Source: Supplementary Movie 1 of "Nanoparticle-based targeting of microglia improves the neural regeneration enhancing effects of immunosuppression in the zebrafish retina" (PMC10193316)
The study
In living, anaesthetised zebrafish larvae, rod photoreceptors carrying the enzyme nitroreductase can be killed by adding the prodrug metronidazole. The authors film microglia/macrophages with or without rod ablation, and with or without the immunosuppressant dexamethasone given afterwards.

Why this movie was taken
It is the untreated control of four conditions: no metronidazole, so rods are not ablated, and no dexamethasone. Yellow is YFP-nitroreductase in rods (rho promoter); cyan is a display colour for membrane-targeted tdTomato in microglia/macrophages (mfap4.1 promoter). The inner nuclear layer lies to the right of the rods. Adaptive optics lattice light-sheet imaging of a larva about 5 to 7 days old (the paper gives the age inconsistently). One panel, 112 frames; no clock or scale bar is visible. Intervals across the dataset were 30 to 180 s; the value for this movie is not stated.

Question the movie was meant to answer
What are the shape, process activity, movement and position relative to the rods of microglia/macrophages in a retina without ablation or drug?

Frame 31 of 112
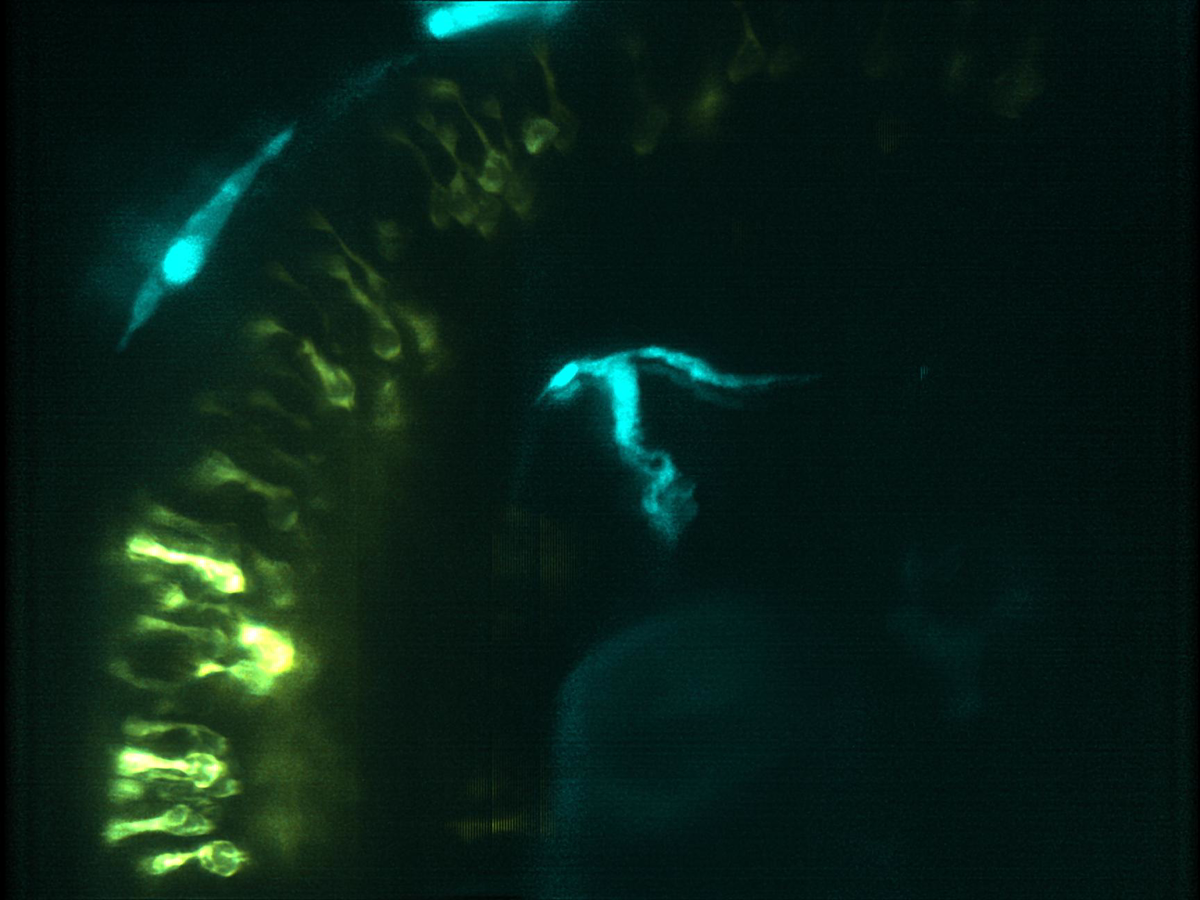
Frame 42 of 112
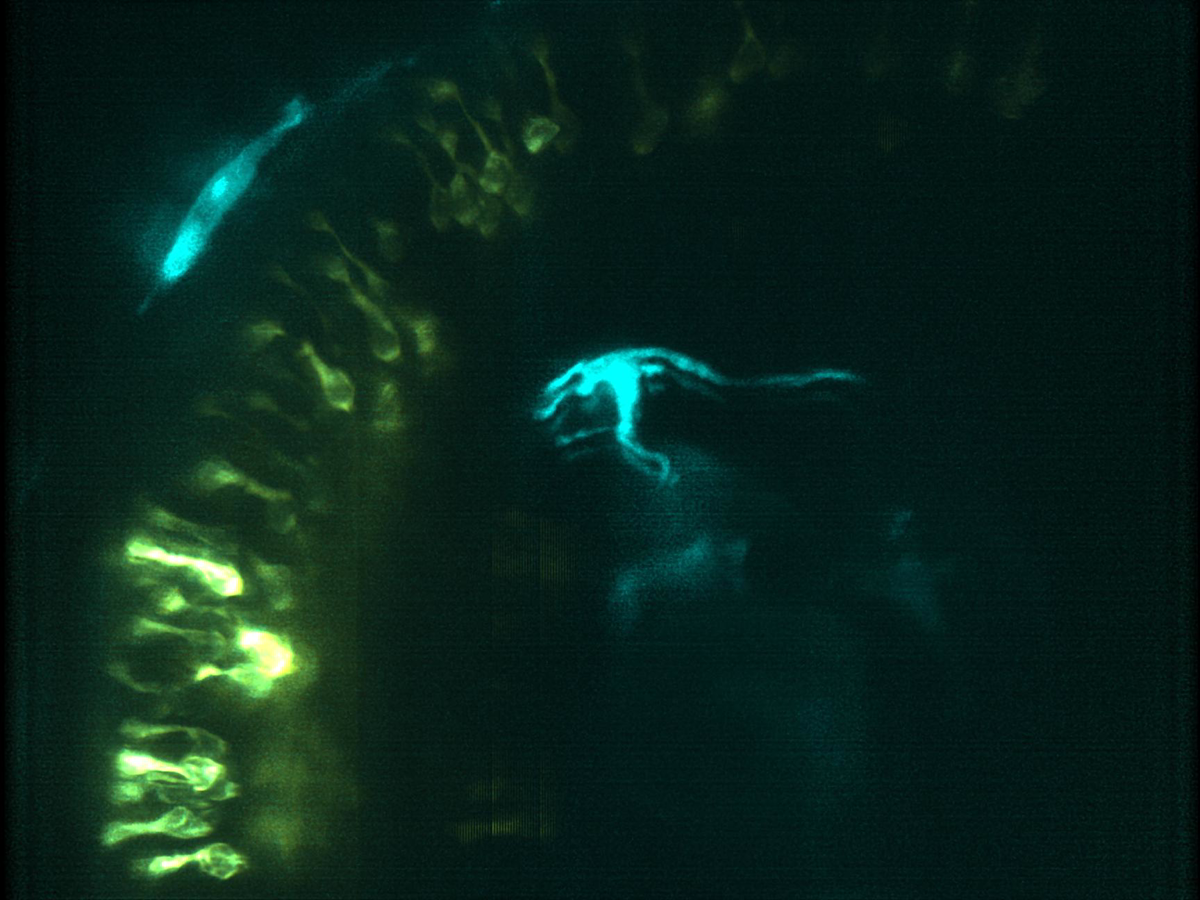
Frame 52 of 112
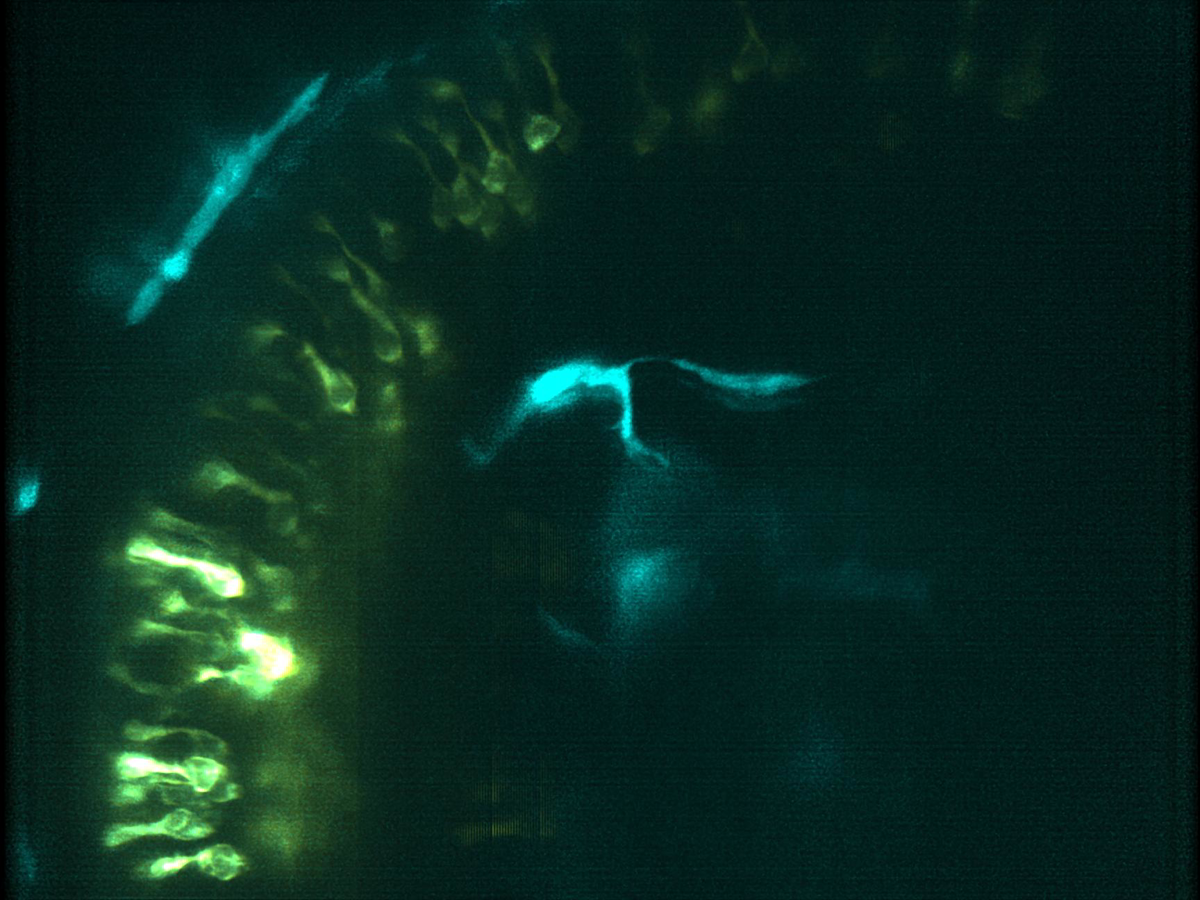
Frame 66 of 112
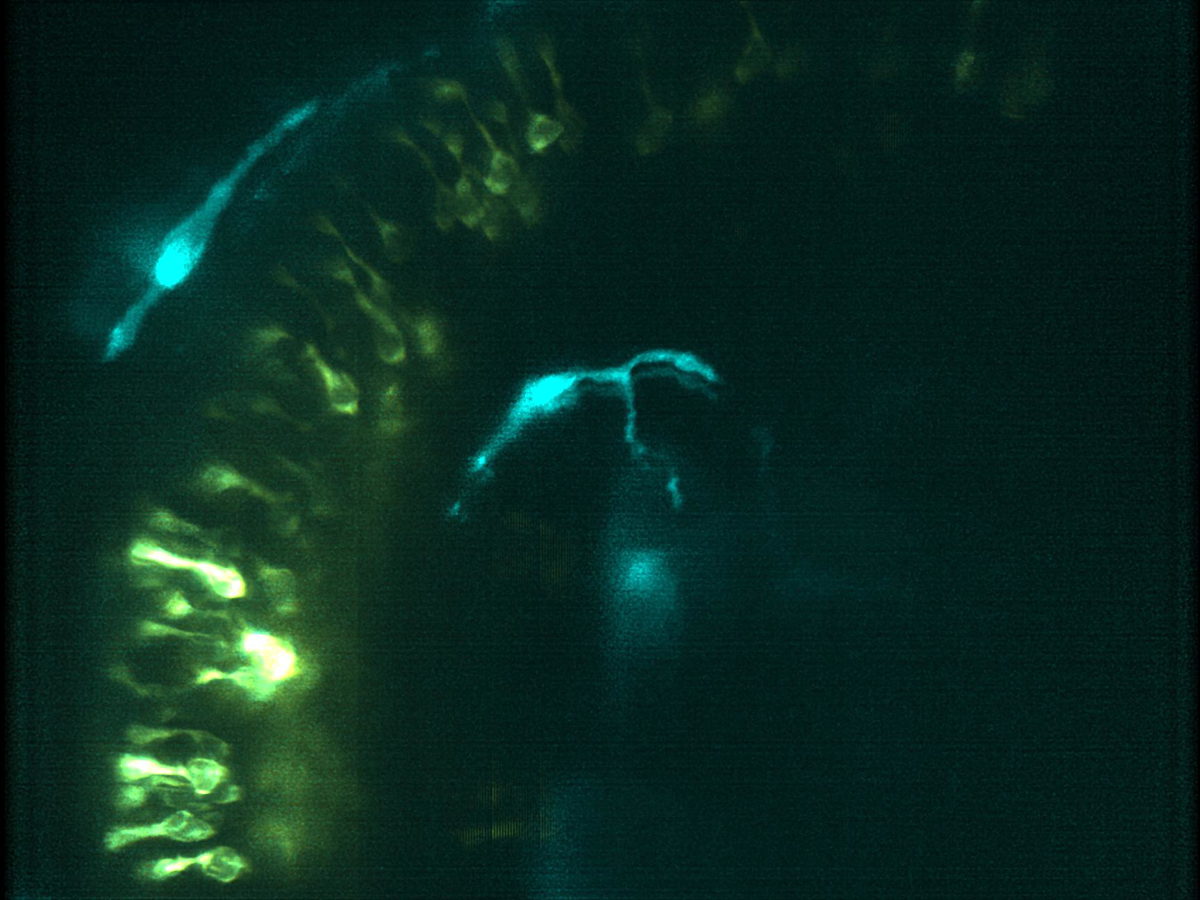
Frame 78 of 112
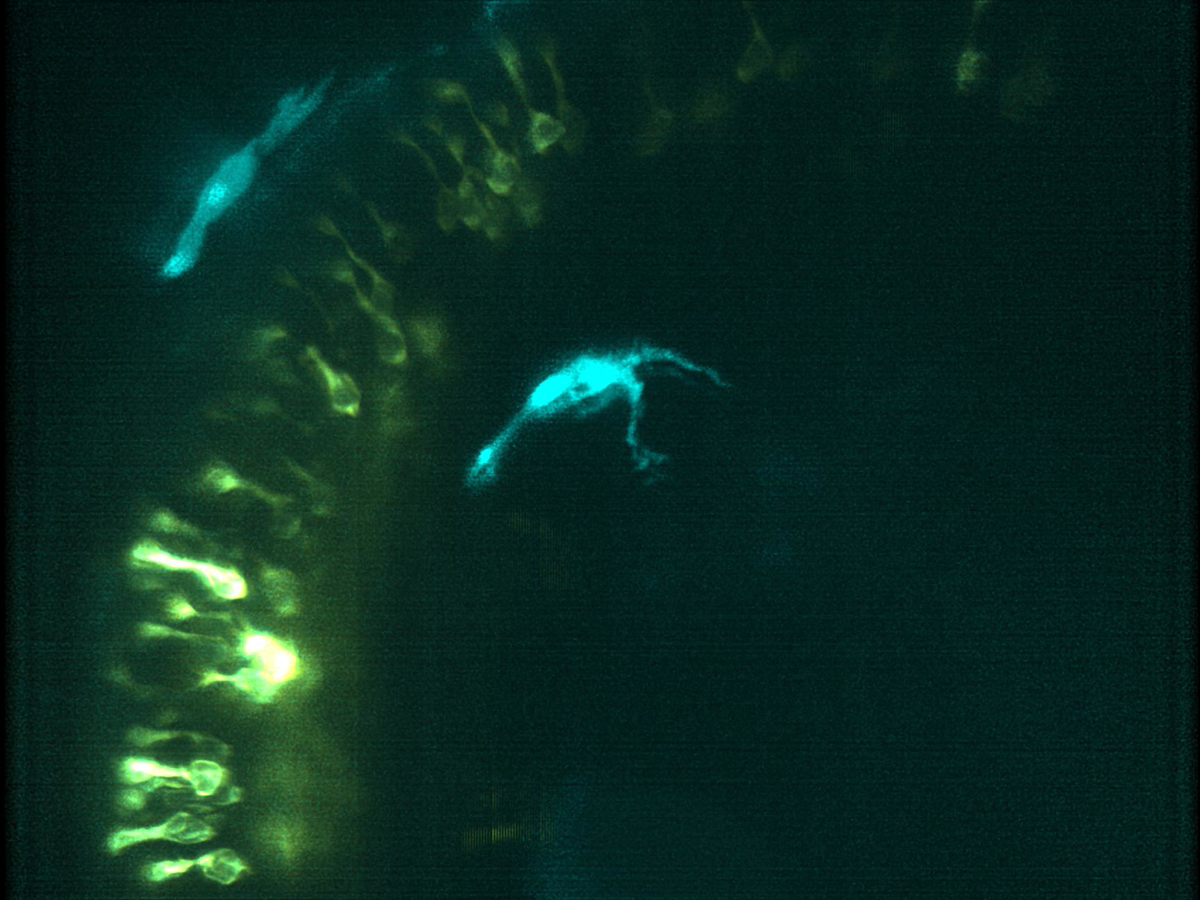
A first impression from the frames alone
The side process stays pinned at one tissue site while the cell's bulk passes back and forth across it. Seen: from about frame 29 to 99 the base of the side process hardly shifts. Meanwhile the bulk of the cell lies in the side shaft (29-39), then on the rod side of the junction (51-67), then inward (78-83), then on the junction itself (86-92). At 89-92 a new outward process grows nearly opposite the side process, so the cell becomes a cross at that site. The notes treat the side process as a temporary probe, but its shaft outlasts most other branches and only its tip is labile. Inference: the junction may be an adhesion site or a crossing of two permissive paths, for example a radial Müller glial path and a tangential layer boundary or vessel. Patrolling would then mean shifting cytoplasm through a semi-fixed skeleton of processes. The site is left only after frame 99.

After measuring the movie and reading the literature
Microglial side arm stays put as body shifts
In the one undamaged-retina cell that could be followed, the base of an immune cell's side arm kept its distance from the rods to within about a micrometre for some 80 movie frames, while the cell's main body slid roughly 16 micrometres towards the rods and back.

What cannot be tested comes first: no tissue, vessel, actin or microtubule label and no 3D stack is available, so the cause of the pinning is open. The claim rests on one side arm of one cell.

In the undamaged retina, an inner microglial cell has an arm towards the rods, one inward, and from about frame 20 a side arm parallel to the rod layer. With frames registered to the rods, the shaft just below the branch point was found in 79 of 81 frames (21-101), at 228 px with SD 1.7 px (1.1 after removing slow drift). The brightest part of the body ranged over 109 px, and the two were uncorrelated (r=-0.04). By the figure's scale bar this is about 0.3 um against some 16 um, for perhaps 80-95 minutes (by-eye estimate). The tip is labile.

Two parts of the first reading need correcting. While the arm exists, the body goes from junction to rod side (48-82) and back to the junction (83-102); it does not really pass across. The crossing from the inward side came before the arm formed. And the site is fixed in one direction only: the cell shifts about 35 px along the arm's own line after about frame 79. The arm is lost at 100-102, just before the body leaves. The outward process forming the cross at 89-92 stands close to the line, as did brief ones in frames 9-13, but the body was near the line both times and other outward processes stood elsewhere, so this is weak evidence for a track.

My explanation is branched motility in packed tissue, with arms held sideways by neighbours while cytoplasm shifts between them (about 65%). A specific adhesion (20%) or a self-stable arm (10%) remain possible.

Other movies do not make a rule. In Movie 3 (rods ablated) a process root held near one position, with dips of up to 12 px, over 8 distinct images while the body moved about 65 px, then was lost. In Movie 4 the side arm was withdrawn as the body left. Movies 2 and 5 could not test it.

The paper describes only extending and retracting processes, prints two stills of this cell without remark, and gave no process measurements when a referee raised them. The nearest opened paper describes branched zebrafish macrophages at tissue junctions. What is left as new is one measured example in an unstimulated retinal microglial cell.

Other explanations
R1 Specific adhesion or contact (synaptic layer, neuron, Muller glia, vessel): about 20%. For: SD about 1 px for 79 frames. Against: the junction shifts about 35 px along the shaft's line, and the shaft goes before the body leaves. An anchor lower on the shaft is not excluded.
R2 Intrinsically stable microtubule-rich arm with no tissue cue: about 10%. For: microtubule-based branches known. Against: the same paper finds developmental microtubule branches highly dynamic. No reporter here.
R3 Overlap of successive side processes at different depths: about 4%. Against: detected in every frame 21-99 with a smooth position and similar bend near y 200 over many frames. The 3D stack was not available.
R4 Drift, registration or display artefact: about 1%. The body and other branches move in the same registered frames.

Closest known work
PMC12757058 (opened by passages) is nearest: branched macrophages in zebrafish tailfin and on hexagonal networks span several junctions, with competing arms and measured junction residency times. Same: arms on tissue-set paths. Differs, and what is left as new: retinal microglia in an undamaged retina, and a measured side arm that holds its radial position while the body shuttles; one cell.
PMC9674339 (opened by passages): zebrafish tectal microglia with microtubule-based branches and centrosome movement into one branch; about engulfment.
PMC10820749 (opened by passages): larval zebrafish retinal microglia and Muller glia contact in clearing dying cells; no pinned arm in the passages read.
PMC13365027 (opened by passages): body mobility of ramified aged mouse microglia; different context.
PMC8608893, PMC3026789 (search openings only): retinal microglia spacing and process dynamics.

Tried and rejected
Drift or registration as cause: rejected (body moves 109 px in the same registered frames). Several overlapping processes: disfavoured by continuous detection. Fixed point anchor at the junction: disfavoured. Reuse of the line by outward processes as evidence for a track: withdrawn as support, because the body was near the line at both times. Whole-cell mask centroid: not used as main readout, because out-of-focus light and detached fragments shift it. Matching the figure stills by the outer cell's brightest point: uninformative, so the interval is by eye. Literature searches for body translocation past fixed microglial arms: no direct match, limited to the open-access part.

